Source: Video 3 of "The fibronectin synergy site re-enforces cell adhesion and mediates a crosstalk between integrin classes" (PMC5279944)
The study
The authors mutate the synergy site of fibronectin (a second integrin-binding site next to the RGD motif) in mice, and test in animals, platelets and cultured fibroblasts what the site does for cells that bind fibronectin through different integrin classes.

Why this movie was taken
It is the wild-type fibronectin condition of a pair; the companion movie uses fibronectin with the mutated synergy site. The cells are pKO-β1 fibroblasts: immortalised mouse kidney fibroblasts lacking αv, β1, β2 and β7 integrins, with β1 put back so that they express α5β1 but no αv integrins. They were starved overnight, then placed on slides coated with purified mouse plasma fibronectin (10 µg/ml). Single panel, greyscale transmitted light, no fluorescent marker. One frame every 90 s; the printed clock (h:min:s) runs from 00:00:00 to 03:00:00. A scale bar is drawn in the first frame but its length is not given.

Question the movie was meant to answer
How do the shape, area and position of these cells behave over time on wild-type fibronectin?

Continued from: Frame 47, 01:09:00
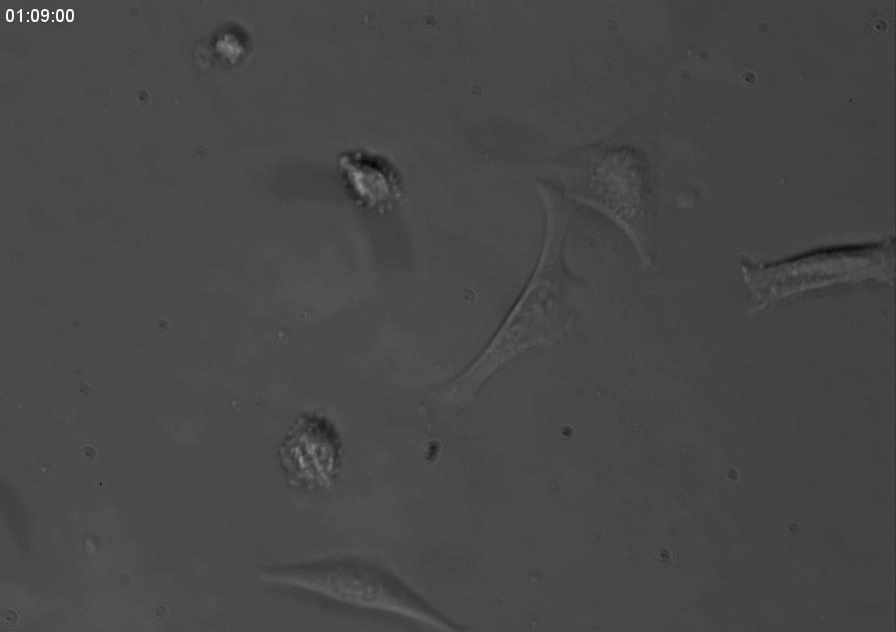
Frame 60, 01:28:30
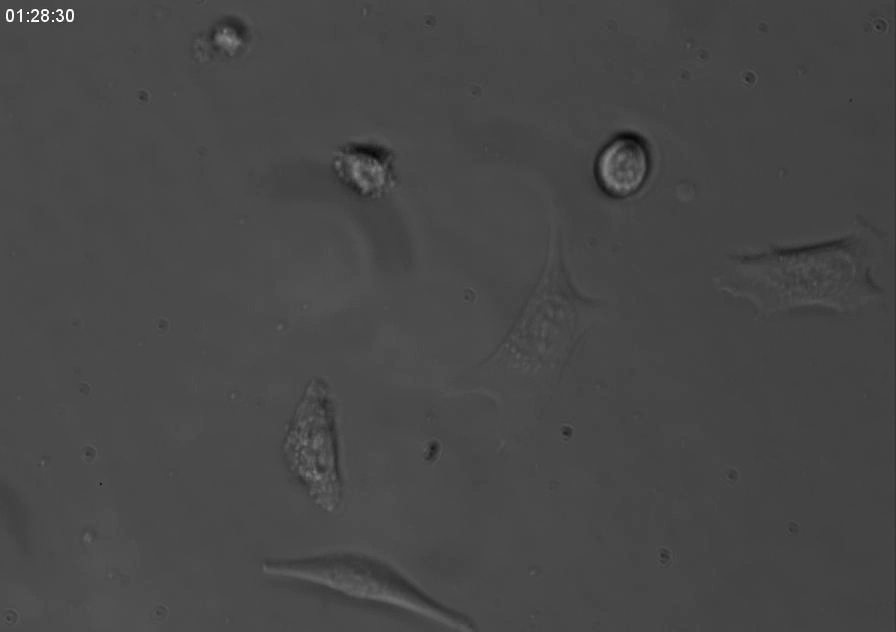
The upper-right fibroblast is reversing its spreading, probably to enter mitosis. It is still broad at 01:18:00, draws into a teardrop by 01:24:00, and becomes a smooth, refracting sphere by 01:28:30, near its former site. Known mitotic rounding combines adhesion disassembly with rising cortical tension and pressure. The smooth outline argues against blebbing death, but chromosomes are not resolved, so simple detachment remains possible until it divides or respreads.

The central cell's lateral front ruffles, then joins the old leading tip in a broad, thin sheet. Its flank loses its thick edge and its nuclear region shifts toward that sheet by nearly half a rounded-cell diameter beyond the shared drift, real though small translocation. The rightmost cell blebs around its margin until about 01:18:00, brings in its trailing end by 01:21:00, then flattens and advances its front toward the others by a little under half a diameter. Its granular body stays in place and its rear is putting out processes again by 01:28:30, so this is respreading rather than clear migration. The lower-left cell finally thins and elongates from about 01:16:30, so its earlier rounding was a reversible delay. The formerly knobbed cell and the late arrival remain thick.

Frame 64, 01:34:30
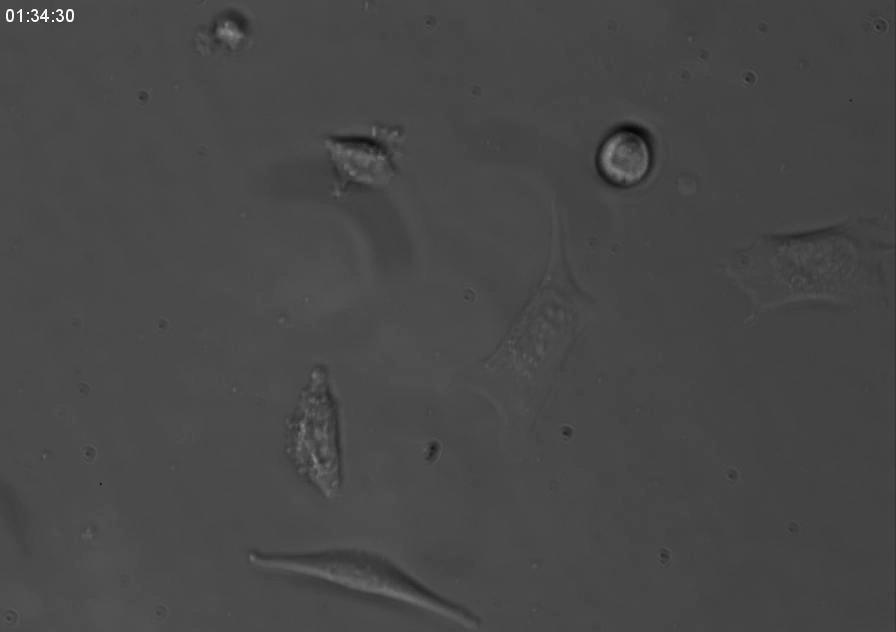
The formerly knobbed fibroblast is finally leaving its long delay, so even the slowest of the original six can spread on wild-type fibronectin through α5β1. It pushes out one short process by 01:30:00, facing away from the rounded cell, and holds it. In the last 90 s its thick body thins into a cornered shape with knobby projections at other corners. Early anchorage at one point probably let protrusion overcome cortical tension, though this flattening must still persist.

The upper-right cell stays a smooth, refracting sphere and neither divides nor respreads. Six minutes is compatible with mitosis, but detachment is not excluded.

The rightmost cell keeps thinning: its rear corners give way to a faint sheet extending away from the others, while its front does not clearly advance. It is therefore still spreading at both ends rather than migrating. The lowest cell extends its left tip slightly beyond the shared drift. The central cell stays thin and anchored, the lower-left cell stays elongated, and the late arrival remains round.

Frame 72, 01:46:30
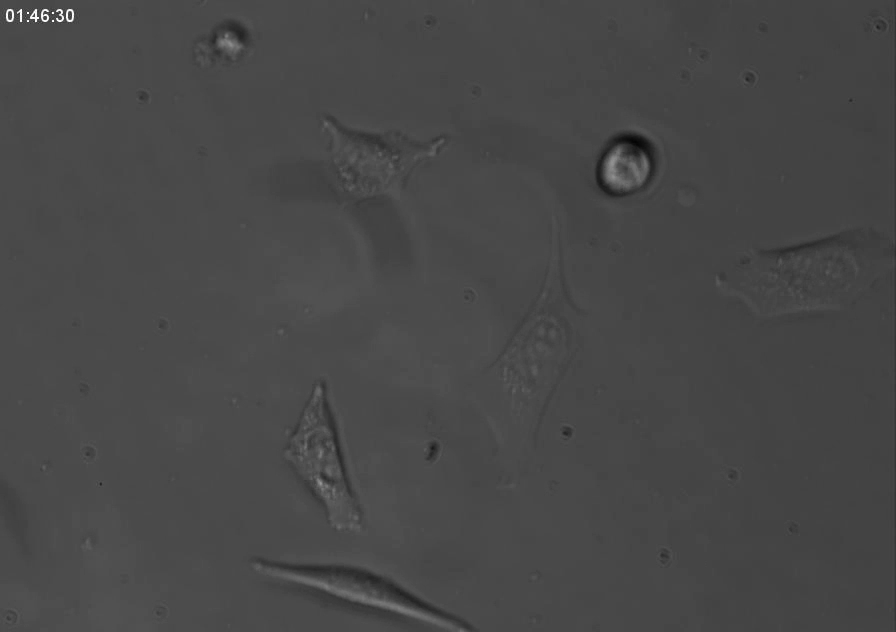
The formerly knobbed fibroblast completes its switch from thick to flat, and the flattening persists, so α5β1 on wild-type fibronectin supports spreading in the last of the original six. Its refracting body thins into a granular, many-cornered sheet by 01:39:00. By 01:46:30 it keeps two long corners with a concave edge between them, as expected if myosin II draws the margin in between adhesions that hold.

The lower-left cell becomes a triangle with one taut flank. Its lower end advances beyond the shared drift, flares into a small foot at 01:42:00, then narrows again, probably a protrude-and-contract cycle. The central cell's nuclear region edges slightly toward its leading sheet while its tail follows only the drift, modest further evidence of translocation.

The rightmost cell draws in the thin spike at its lower front corner, though the corner itself holds, and its upper edge firms, suggesting renewed tension without clear advance. The upper-right cell is still an undivided sphere after 18 minutes, which does not separate mitosis from detachment. The lowest cell and the late arrival hold their shapes.

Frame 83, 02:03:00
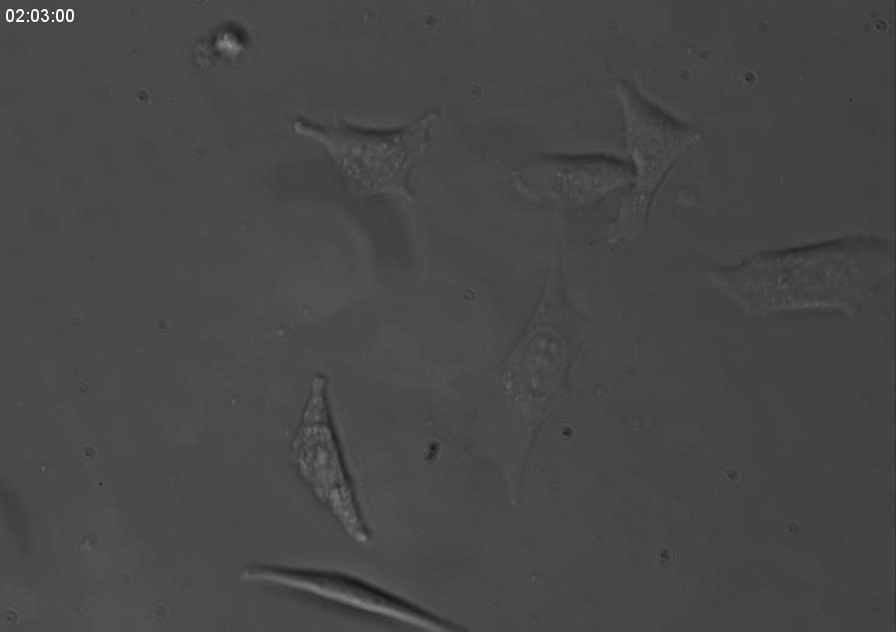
The upper-right fibroblast was in mitosis: about 20 minutes after rounding it splits into two daughters, so simple detachment is now excluded. The sphere lengthens at 01:48:00 and has become two joined lobes by 01:49:30, as the actomyosin ring known from cytokinesis would pinch it. Blebs appear on both lobes, then persist mainly on the far daughter until 01:54:00, probably where cortical pressure is released.

Both daughters flatten between 01:54:00 and about 01:58:30, the near one first. That matches the more prompt of the freshly placed cells rather than beating them, but without the long lag of the slow ones. Mitotic cells are known to stay tethered by retraction fibres, along which daughters respread (PMC7614879); such fibres could give α5β1 a head start on fibronectin here, though none is resolved. By 02:03:00 one daughter is elongated and the other three-cornered, drawn out in opposite directions but still touching; a midbody bridge is not resolved.

The central cell's side lobe at 01:57:00 is transient; its tail shortens and its leading sheet narrows to a point. The formerly knobbed cell lengthens its far corner, and the lower-left cell's lower end advances and tapers. The late arrival remains round.

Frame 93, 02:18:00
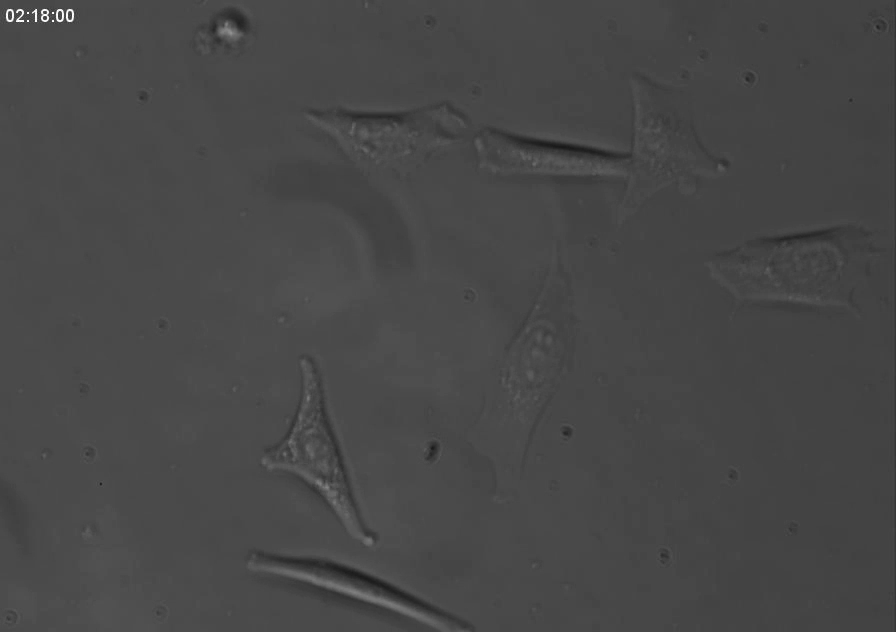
The two daughters are using fresh α5β1 anchorage on fibronectin to polarise away from each other. The elongated daughter pushes its free end toward the formerly knobbed cell while its other end stays against its sister. By 02:10:30 it is a long rod with one taut flank and a blunt, ridged front, probably ruffling actin with myosin II tension behind it. The sister flattens further and draws out an outer corner ending in a small knob, while its lower process thins. Their opposing pull would favour abscission, but separation is not shown.

The formerly knobbed cell shortens its lower corner at 02:10:30, has lost it by 02:12:00, and rebuilds its side facing the elongated daughter. A changing, forked edge becomes a folded lobe by 02:18:00, nearly closing the gap; contact is uncertain.

The lower-left cell sprouts a third process by 02:10:30 and keeps it, with concave edges between three holding points. The central cell's leading sheet broadens again, so its narrowing was reversible, while its nuclear region mostly follows the drift. The late arrival stays round.

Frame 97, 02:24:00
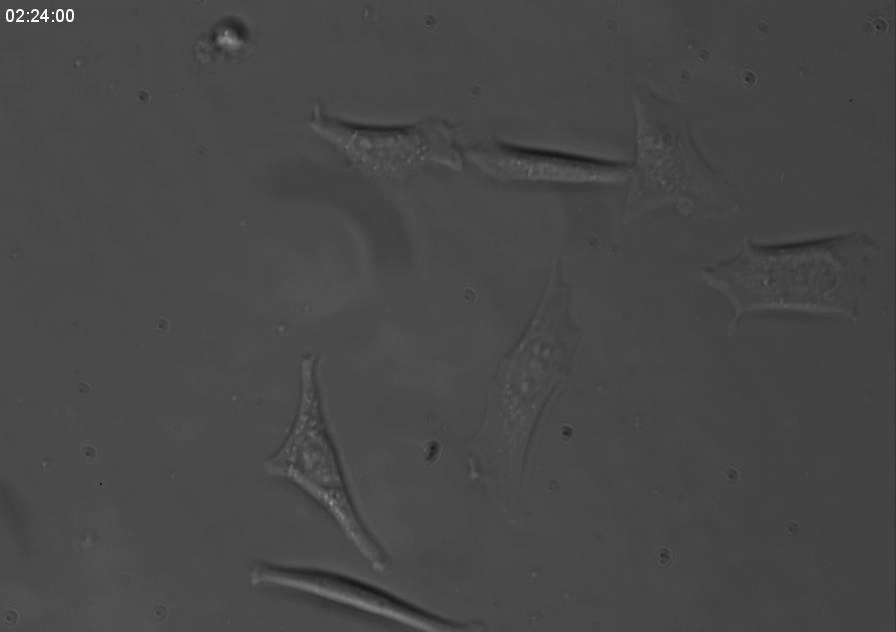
The formerly knobbed fibroblast and the elongated daughter are bringing protrusive fronts up against each other, probably through repeated Arp2/3-driven extension. The former's folded lobe collapses by 02:19:30 into a changing, forked edge, then opens by 02:24:00 into a thin sheet abutting its neighbour. The daughter's blunt front tapers and thins as it advances, leaving a shorter thick region behind its taut flank. The edges now look apposed, but whether they touch or overlap is unclear, and neither has withdrawn. At its opposite end, the formerly knobbed cell raises a small process.

The sister daughter loses its corner knob and flattens into a fainter, broader sheet, continuing postmitotic spreading; it still abuts the rod. The lower-left cell lengthens at both ends relative to the shared drift, so its α5β1 adhesions probably hold while both tips protrude. The rightmost cell's front sharpens to a point with concave flanks and little net advance. The central cell bulges slightly along its side, but its nucleus only drifts. The late arrival stays round.

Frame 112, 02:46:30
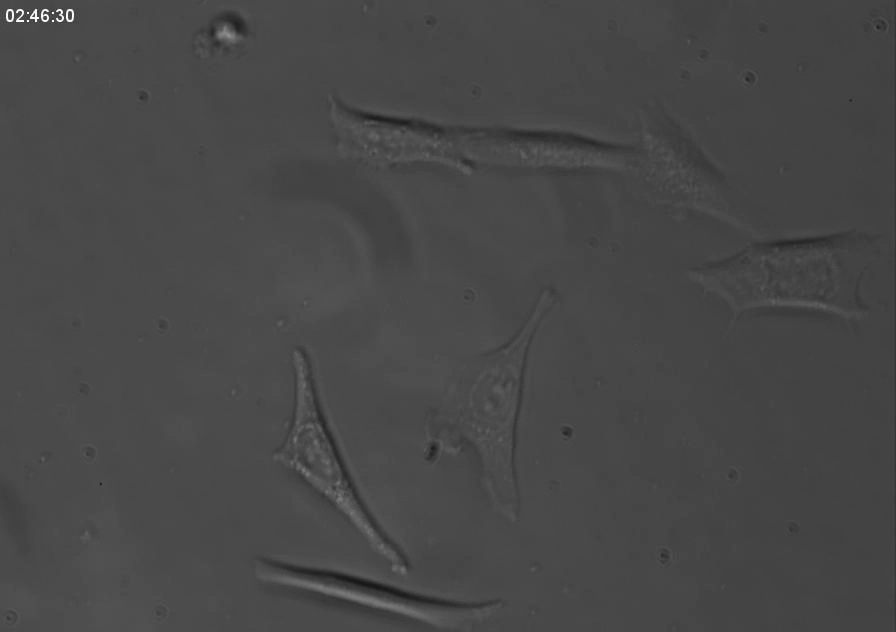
The central fibroblast now crawls clearly, probably by renewing α5β1-supported protrusion on one side while myosin II pulls in the rest. Its side bulge facing the rightmost cell disappears and it slims into a spindle by 02:31:30. It then opens a new lateral sheet toward the lower-left cell, starting as small ruffling spurs at 02:33:00. A folded lobe there at 02:39:00, probably a ruffle, is replaced by another ruffling corner nearer the lower end. The nuclear region moves toward this sheet by about four-fifths of a rounded-cell diameter beyond the shared drift, the tail tip draws in, and the opposite flank becomes a long, taut arc.

The formerly knobbed cell and elongated daughter close their gap by 02:31:30 and stay joined in outline without recoil, although contact and overlap cannot be separated. The former draws its far end inward and raises a small lobe beside the junction by 02:42:00. The sister narrows and extends a process that abuts the rightmost cell's upper margin by about 02:39:00 and stays there; the rightmost cell's front advances slightly while its rear edge turns concave. The lower-left cell lengthens downward; the late arrival stays round.

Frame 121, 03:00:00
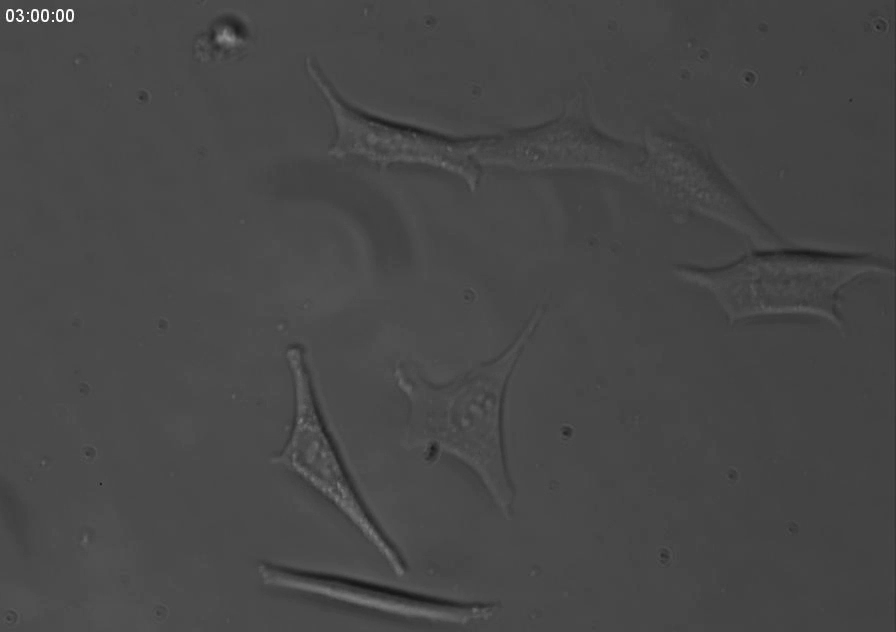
The central fibroblast keeps crawling toward the lower-left cell, probably by renewing Arp2/3-driven protrusion over new α5β1 adhesions. Ruffles crowd its leading corner at 02:51:00. By 02:54:00 a second arm with a ruffling tip has emerged, leaving a broad sheet between two corners. The nucleus and taut flank follow beyond the shared drift and the tail tip draws in, so front and rear are coupled.

The elongated daughter loses its thick flank and spreads sideways from about 02:51:00 into a pointed peak, so its rod shape was reversible. The formerly knobbed cell draws out a long process at its far end and a short spike beside the junction. The sister's process still abuts the rightmost cell without recoil, and the latter pulls into four corners with concave edges, as tension between holding points would produce.

The lower-left and lowest cells change little. After three hours, α5β1 has supported spreading in all six original cells, with varied delays, and continual reshaping but limited migration except in the central cell; the late arrival never spread.

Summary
These fibroblasts must hold fibronectin through α5β1, without αv integrins. Bound integrin is known to link to actin and promote Rac–Arp2/3 protrusion, while myosin II pulls against the adhesions; neither was labelled here. The cells began rounded, as cortical tension would keep them. Spreading started at about 3 to 4.5 min, and all six early cells showed at least a fringe by 10.5 min, though one stayed thick until about 1 h 34 min. From about 13 to 30 min, radial spreading gave way to corners, spindles and taut concave edges, probably as contractility pulled between holding points. Spreading was reversible: the rightmost cell's body partly re-thickened by about 21 min, and the lower-left cell withdrew by 36 min and respread from about 1 h 16 min. The upper-right cell rounded by 1 h 28 min, was cleaving by 1 h 49 min, and its daughters flattened by about 1 h 58 min. The central cell's nucleus crept about one rounded-cell diameter between about 1 h 16 min and 2 h 24 min, then crawled clearly, a further 1.3 diameters by 3 h. A late-settling cell never spread, although it stayed fixed to the slide.

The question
The movie answers this partly: clearly for shape, qualitatively for area and, once the shared stage drift is removed, fairly for position. Shape goes from round (00:00:00) through lamella-fringed (00:13:30) to spindle, triangular or many-cornered (01:04:30, 01:46:30, 03:00:00), with continual remodelling. Footprint increases over the starting state in all six early cells, but unevenly and with reversals; thin edges are often too faint to trace, and the scale bar has no stated length. Most bodies stay near their sites; the central cell, whose nucleus moves about two diameters after 01:09:00, is the clearest exception. In the companion movie on mutated fibronectin, no cell shows a lamella at 15 min, the first become angular at about 20 to 35 min, and all but one have spread by about 75 to 90 min. That fits slower early spreading by α5β1 without the synergy site, with spreading still reached later; it rests on a handful of cells per movie, and a different focus there could hide very thin lamellae.

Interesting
1. The daughters flattened within about 9 min of the first visible furrow, with the flattening itself taking about 4.5 min. That is similar to the prompt fresh cells, one of which collapsed from thick to flat in 90 s, but lacks the long lag of the slow ones. They may inherit retraction fibres, which are known to guide respreading (PMC7614879), though none is resolved and this is one division. Live imaging of β1 and membrane through mitosis, with laser cutting of the fibres, would test this.

2. Spreading delays ranged from minutes to about 90 min, and slow cells kept thick, beaded margins. Cortical tension, surface α5β1 level or cell health could set the lag. The late arrival moved with an inert attached particle throughout their shared time on the slide, so it was held in place yet never spread; it may be dying. The variation is certain, its cause is not. Measuring surface α5β1 and viability per cell, and mildly inhibiting myosin II, would separate these.

3. From about 2 h 31 min, the formerly knobbed cell and one daughter stayed apposed without visible recoil, and from about 2 h 39 min the sister's process abutted the rightmost cell. Weak contact repulsion or adhesion is possible, with low confidence because contact is unresolved. Membrane labels, cadherin staining and controlled collisions would test it.

